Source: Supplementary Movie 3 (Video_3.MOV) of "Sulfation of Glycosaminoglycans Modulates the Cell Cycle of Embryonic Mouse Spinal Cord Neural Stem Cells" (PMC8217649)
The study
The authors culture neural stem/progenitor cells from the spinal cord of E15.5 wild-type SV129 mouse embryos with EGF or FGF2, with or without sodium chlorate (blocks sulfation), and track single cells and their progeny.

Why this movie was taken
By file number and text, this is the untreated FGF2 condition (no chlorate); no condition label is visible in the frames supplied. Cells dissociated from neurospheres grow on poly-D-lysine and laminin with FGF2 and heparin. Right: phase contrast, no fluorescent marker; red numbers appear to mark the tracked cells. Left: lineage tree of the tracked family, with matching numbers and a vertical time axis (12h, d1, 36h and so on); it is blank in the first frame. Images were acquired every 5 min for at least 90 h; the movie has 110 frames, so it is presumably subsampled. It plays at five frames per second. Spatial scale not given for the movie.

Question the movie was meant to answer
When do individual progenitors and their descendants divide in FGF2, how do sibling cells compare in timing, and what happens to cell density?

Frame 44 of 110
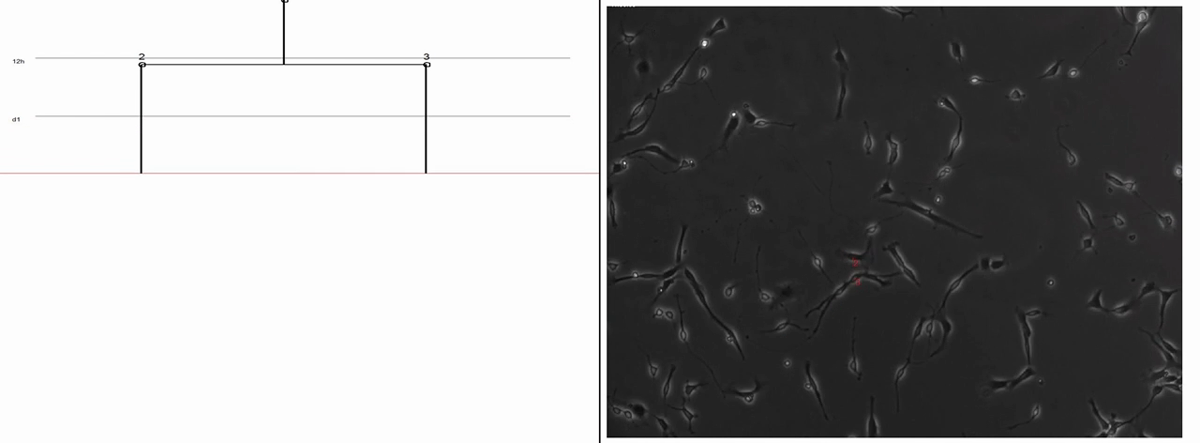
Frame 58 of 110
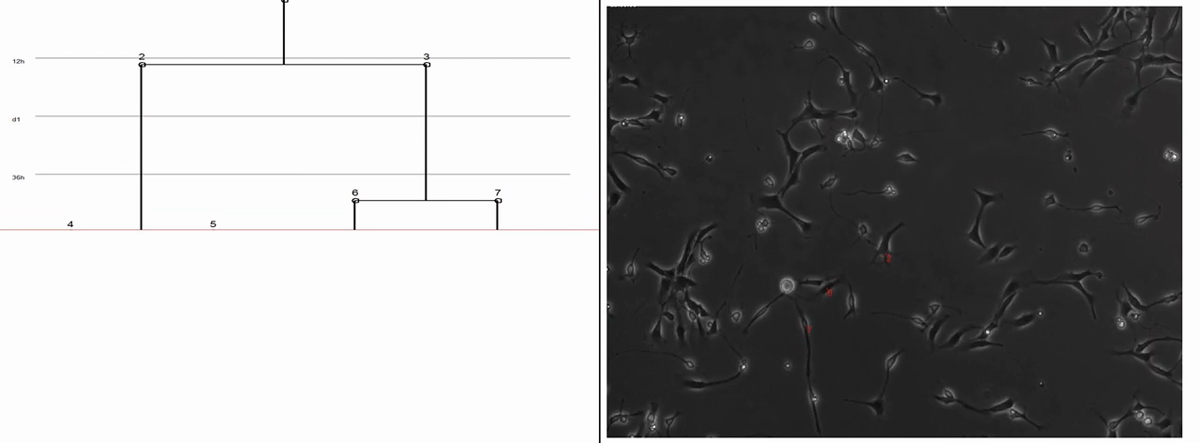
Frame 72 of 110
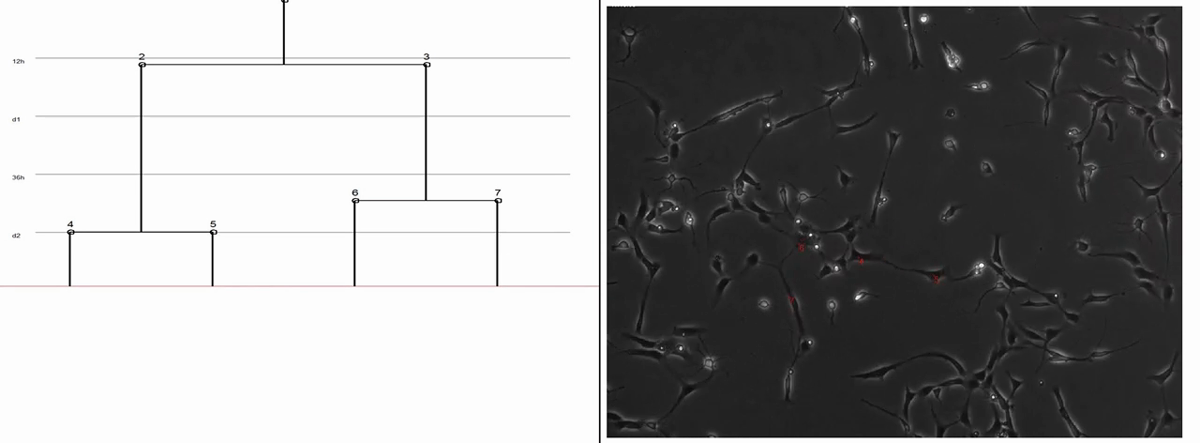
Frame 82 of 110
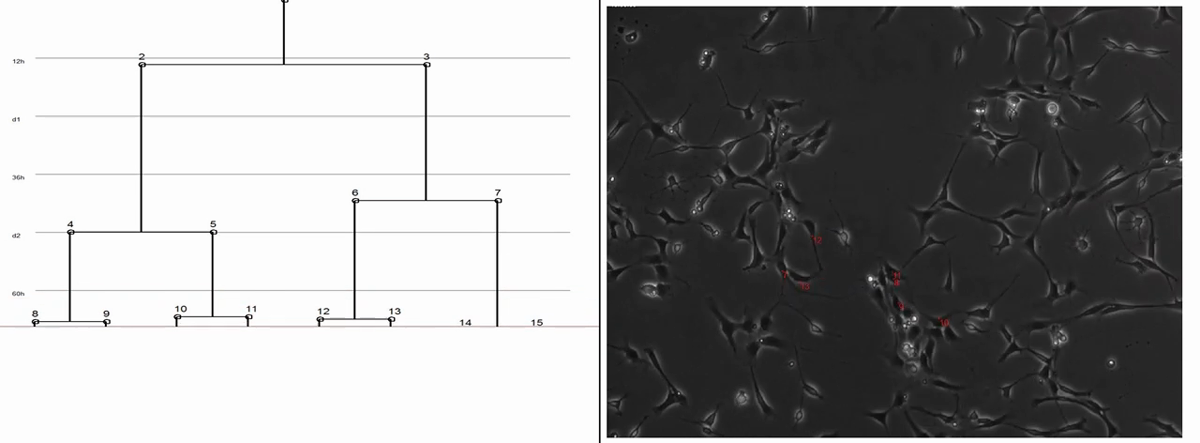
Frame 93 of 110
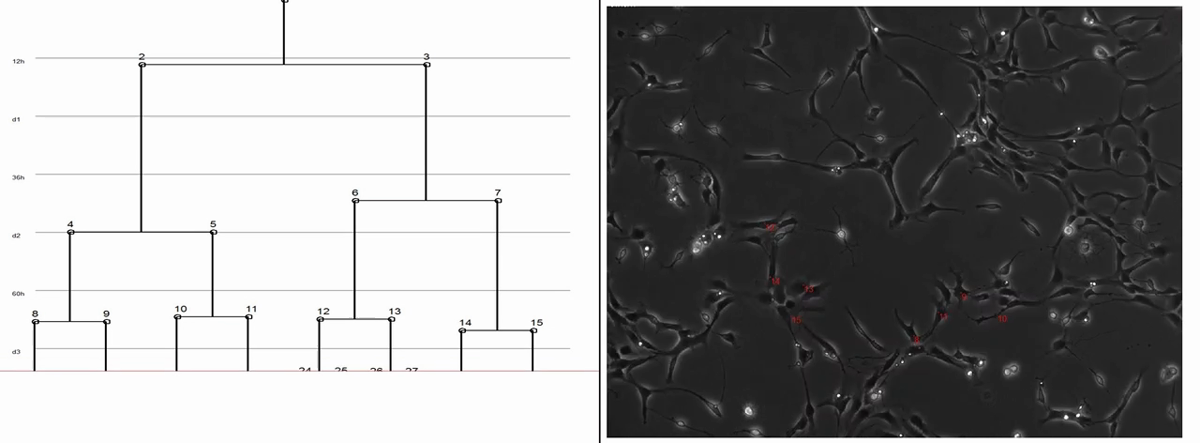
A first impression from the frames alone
Two cells stop migrating, do not divide and build a radial crown of fine processes, resembling oligodendrocyte-lineage maturation under FGF2. Seen: one small compact cell holds one position from about frame 41 to 106 (roughly 50 h). A second becomes fixed at about frame 58-60, apparently from small bright bipolar cells nearby, and stays to the end. Neither visibly divides, while flat neighbours move and divide around them. Both change from few or short processes to a round, phase-bright body with many thin radial spikes by frames 75-98. The notes mention only flat progenitors and thin-processed, neuron-like cells, so this is a third behaviour. Established: oligodendrocyte precursors pass from bipolar and motile to multipolar and stationary, and embryonic spinal cord neurospheres can make oligodendrocytes. Inference: these are oligodendrocyte-lineage cells leaving the cycle although FGF2 is expected to hold precursors back. Astrocytes, microglia-like cells or poorly spread arrested cells are alternatives.

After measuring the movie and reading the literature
Two cells settle and sprout radial spikes
In a culture of mouse spinal cord stem cells, two small two-ended cells stop moving, are not seen to divide for about two days and grow a ring of fine spikes; their cell type was not tested, and the movie very probably shows EGF plus chlorate rather than FGF2.

What could not be tested comes first. No marker and no 5-min frames are available, so cell type and cell cycle exit are inferred. Figs 3, 5 and 6 of the source paper, drawn from this experiment, were not opened; only their captions were read.

The behaviour itself is real in 2 of 2 named cells. Cell A is slender and two-ended until about frame 37 and holds one place from f36 to f103, about 55 h. Cell B is a slender mobile cell until f58 and then stays to the end, about 42 h. Template tracking keeps both within a few pixels, the size of the field jitter, while labelled progenitors move a median of 9 px per frame (28 steps). Neither is seen to round up or leave a sister after settling. Both gain fine radial processes over many hours. One correction: A is lost at f104, when a dark cell with a bright inclusion occupies its place.

They are not unique. Of 7 fixed or spiked cells I examined here, 3 have a crown and one more is clearly multipolar. One of two candidates followed in the EGF control movie is similar, though it shifts by about 30 px on the way. No clear crown appears in the last 20 h of the two FGF2 movies, but one stops at about 63 h and each condition is one field.

The condition also changes. The text calls Movie 3 FGF2 control. The supplement's legends call it EGF plus chlorate, and its tree is that of Fig 4C, EGF+NaClO3, not Fig 4D. The idea of cells maturing although FGF2 should hold them back therefore falls.

The bipolar-to-multipolar, mobile-to-fixed order fits the oligodendrocyte lineage, and the same laboratory stained a few O4+ cells in such cultures kept in EGF or FGF2. I put this at about 45%. Counting against it, most of the 7 cells are lost, turn granular or become very bright before the end, and only B clearly persists. Stalled or stressed progenitors are therefore a serious rival (about 25%). Immature neurons remain open too: chlorate raised neuron numbers and left the O4 share unchanged in a related culture.

So the behaviour is confirmed, its cause is untested, and what is new beyond May 2018 is a live sequence in two cells without markers. Staining cells followed live in all four conditions would decide identity and whether EGF and FGF2 differ.

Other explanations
1. Stalled, poorly spread or stressed progenitors, about 25%. For: chlorate present, and most of the fixed cells examined are lost or become granular or very bright. Against: processes are added over tens of hours before that, and one EGF control cell (no chlorate) has a crown. 2. Immature neurons, about 20%. For: phase-bright round bodies; chlorate raised the neuron share and left the O4 share unchanged. Against: many short symmetric spikes and no dominant neurite, where chlorate neurons averaged 1.88 neurites. 3. Astrocyte-lineage or microglia-like cells, about 10%. For: GFAP+ cells occur in these cultures. Against: small round body, origin from slender bipolar cells. 4. Different cells passing through the same spots: rejected by tracking for A f36-103 and B f59-110; true for A's spot after f104. 5. Focus or compression artefact: rejected as sole cause, since flat neighbours are sharp in the same frames.

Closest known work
Nearest: PMC6078350 (May 2018, opened in passages): same laboratory; the source paper says its control data were used there. Few O4+, GFAP+ and βIII+ cells stained in E15 spinal cord cultures kept in EGF or FGF2. Differs: fixed cells, no live history of O4+ cells, no chlorate. Left as new: only the live sequence in two named cells, without markers. PMC3423038 (Karus 2012, opened in passages): chlorate left the O4+ share unchanged after four days of differentiation (1.9 v 1.6%) and raised neurons. Differs: endpoint staining, growth factor withdrawn. PMC7438061 (opened in passages): bipolar to multipolar oligodendrocyte stages with markers. Differs: rat cultures. PMC1481529 (opened in passages): time-lapse of O-2A clones; terminal oligodendrocytes do not normally divide. Differs: committed progenitor clones. PMC4992724 (abstract only): EGF is a mitogen for mouse OPCs; not opened.

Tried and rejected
Peaks in the temporal median also pick up debris and clumps, so no frequencies are claimed from them. Tracing A and B back to the first frames was tried; neighbours are too similar and move too far in 50 min, so ancestry and sisterhood are not claimed. The Video_1 candidate near (550,578) is not one continuous cell; another near (904,63) was found by the median but not followed. The cell near (630,35) is fixed and multipolar at f30-78, never shows a crown and is gone by f81.

